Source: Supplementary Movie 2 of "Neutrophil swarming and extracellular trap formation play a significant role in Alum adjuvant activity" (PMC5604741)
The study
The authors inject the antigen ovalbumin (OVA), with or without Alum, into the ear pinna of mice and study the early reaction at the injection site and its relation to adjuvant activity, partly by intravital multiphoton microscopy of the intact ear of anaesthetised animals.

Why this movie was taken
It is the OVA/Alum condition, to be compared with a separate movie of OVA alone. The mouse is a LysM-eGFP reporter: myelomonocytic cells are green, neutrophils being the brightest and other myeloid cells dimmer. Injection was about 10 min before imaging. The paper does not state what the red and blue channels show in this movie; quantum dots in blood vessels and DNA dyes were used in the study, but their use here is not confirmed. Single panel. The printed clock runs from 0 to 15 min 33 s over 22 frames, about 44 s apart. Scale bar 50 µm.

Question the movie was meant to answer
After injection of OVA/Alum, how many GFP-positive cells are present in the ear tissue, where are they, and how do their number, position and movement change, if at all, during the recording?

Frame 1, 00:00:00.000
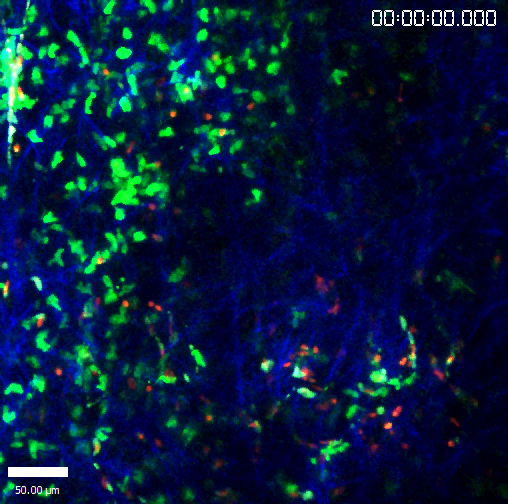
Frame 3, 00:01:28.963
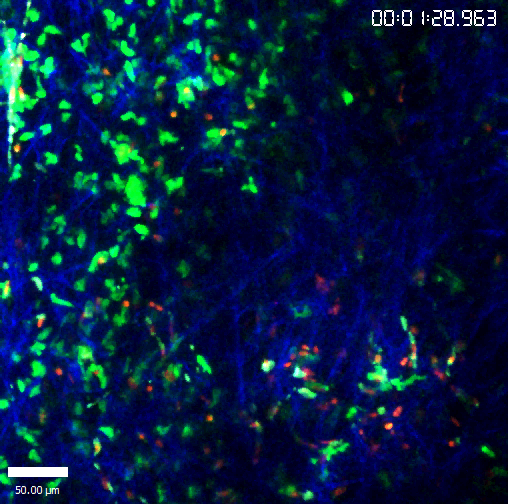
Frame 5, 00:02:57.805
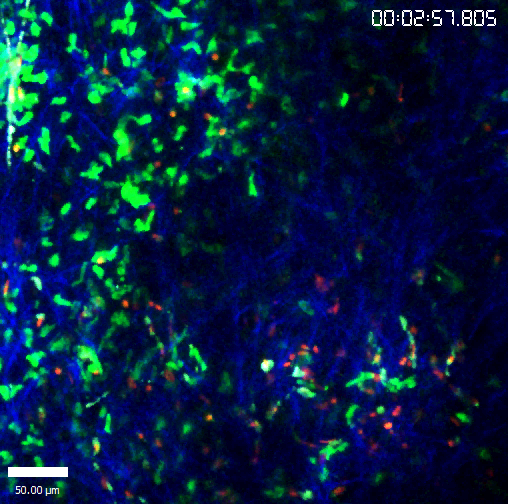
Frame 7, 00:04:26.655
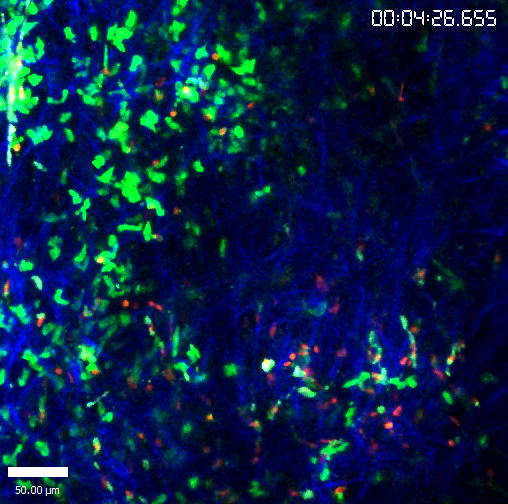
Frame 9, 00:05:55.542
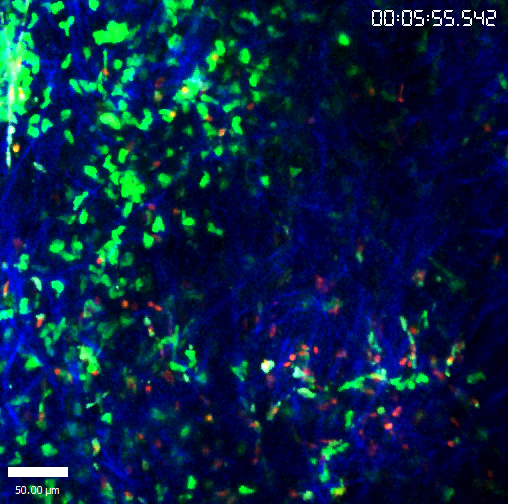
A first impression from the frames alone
One immobile body becomes the centre of a radial, swarm-like halo while similar bodies nearby stay bare. Seen: GFP-positive cells lie on one side of this body at first. By frames 15-17 they surround it, and by frames 19-20 they form a halo with radial projections, with the body still near its centre. Other red-channel bodies within about 50 µm stay small, distinct and mostly uncovered. Known: single damaged cells can seed neutrophil swarms. Inference: only a rare subset of bodies emits a strong cue, or the cue comes from the pale patch or a neutrophil that died there. The lower end of the halo loosens at the end, so growth may already be limited.

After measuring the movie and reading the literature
Immune cells thicken around one red spot
In one movie of a mouse ear injected with an alum vaccine mix, a small clump of green immune cells already sitting on one fixed red spot grows about fourfold in 15 minutes while nearby red spots stay mostly bare, but a slightly larger clump forms at the same time with no bright red spot inside it.

What could not be tested comes first: depth, the identity of the red signal, and the start of the clump are not in this movie, and the inward-motion test did not reach significance at this body.

After OVA/Alum injection into a LysM-eGFP mouse ear, the first reader saw GFP-positive cells, probably neutrophils, gather round one fixed red body while similar bodies stayed bare. The pixels bear this out. Of 31 bright red bodies in the crowd, one gains this much green cover within 12 µm, from 0.59 to 0.96. The body does not move and the field does not drift. The connected green area goes from 226 µm² to about 1000 µm², with a fall to 163 at frame 8, and levels off over the last four frames. Four bright neighbours 23-47 µm away finish at 0.30 or less, although cells pass over them.

Three facts weaken the reader's explanation. First, the body already lies under a green clump about 20 µm wide in frame 1 and is never uncovered; the movie shows a young swarm growing, not starting. Second, about 73 µm away a larger swarm assembles over the same minutes with no bright red body in it. Third, green overlap is not enough: of 8 bodies under strong green in every frame, 4 end poorly covered. Nor is clump size, since a clump of 590 µm² without a red body broke up.

Motion gives no support for a long-range cue. Cells 10-30 µm away move inward slightly, at the 88th percentile of random crowd points; at 30-60 µm there is no bias, and later it is slightly outward. The same test finds the red-free swarm.

The best account is a neutrophil cluster that was already established and went on growing, at a collagen edge beside a pale patch that may be alum or autofluorescent tissue. That the cells recruit each other is inference. The red body may be a dead cell that helped, but the paper's figure of this field omits the red channel and its Methods do not assign a dye.

The paper reports alum-centred swarms and, separately, Sytox-positive cells, not this selectivity. Published work supplies the parts: one fixed pioneer neutrophil as centre, self-reinforcing clusters after contact with necrotic tissue, cloaking, and swarms without dying neutrophils. In Movie 4 a swarm grows round a pale strand while 0 of 3 separate red bodies become centres; Movie 1, OVA alone, has no comparable swarm. This is real but ordinary swarm growth, seen once round a red body.

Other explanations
1. The red body is a dead or dying cell that helps to seed the swarm (about 25 % that it contributes). For: 2.5 µm from the peak-gain region, while about 1.4 % of crowd area is within 3 µm of a bright red body; Sytox Orange was used in the study. Against: 30 of 31 bodies do not gain as much, one of the two interior swarms has no such body, the clump precedes the recording, the dye is not stated, and the position was chosen after looking.
2. The pale green-blue-red patch beside it (local alum, autofluorescent structure or collagen edge) is the cue (about 30 %, can overlap with 1). For: static, on the side where outer cover was early, and the paper shows alum at swarm cores. Against: growth is centred nearer the body; alum is unlabelled here.
3. Depth overlap: body and cells at different depths (about 15 %). For: 2D display only; red is not dimmed by green. Against: the clump stays on the body in 22 of 22 frames.
4. Chance crowding (about 5 %). Of crowd area, 0.5 % reaches this gain and final cover, in four places, two in the dense left edge.
5. Drift, focus or gain change (under 3 %): static red and collagen patterns exclude it.

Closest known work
Nearest: PMC5604741 (opened): neutrophil swarms at alum sites in the same tissue and reporter; core said to be alum; no per-body analysis. What is left as new is only the count that 1 of 31 red bodies gained such cover here.
PMC8298094 (opened in passages): zebrafish swarms form round one rounded, non-motile pioneer neutrophil that excludes propidium iodide beforehand while nearby material takes it up; same single fixed centre, differs in species, wound and dye state.
PMC7372224 (opened in passages): swarm growth follows contact with necrotic tissue and mutual reinforcement in the nascent cluster, and cites a threshold of initial clustering; differs in model.
PMC9038224 (opened in passages; review): death of few cells can attract neutrophils, macrophages may cloak lesions, and swarms can form without dying neutrophils; covers the ignored bodies and the red-free swarm.
PMC7589265 (search listing only): alum draws neutrophils and causes NETs in human skin.
PMC3879961 (Lämmermann 2013) and PMC6474841 (Uderhardt 2019) could not be opened; known here only through the above.

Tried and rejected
Drift, focus and gain change. Inward migration in 2D: near-field trend only and slightly outward later at 10-60 µm; other bodies gave +0.62 (57,215 as y,x; 80th percentile) and -1.33 (114,172; 2nd), and the bare body at 71,105 gave +1.30 at 30-60 µm late (91st; cosine 94th), probably because the red-free swarm lies 27 µm from it. Linking at 44 s in a crowd is error-prone. Red body as necessary cue: rejected by the red-free swarm. Green overlap as sufficient: rejected by 4 of 8 overlapped bodies. Clump size as sufficient: rejected by the 590 µm² clump that broke up. Automatic red-body detection in Movies 1 and 4 also picked up vessels and the scale bar, which were left out. Tracks in Movie 3 were viewed but not digitised. Depth, dye identity and LTB4-receptor tests cannot be run.

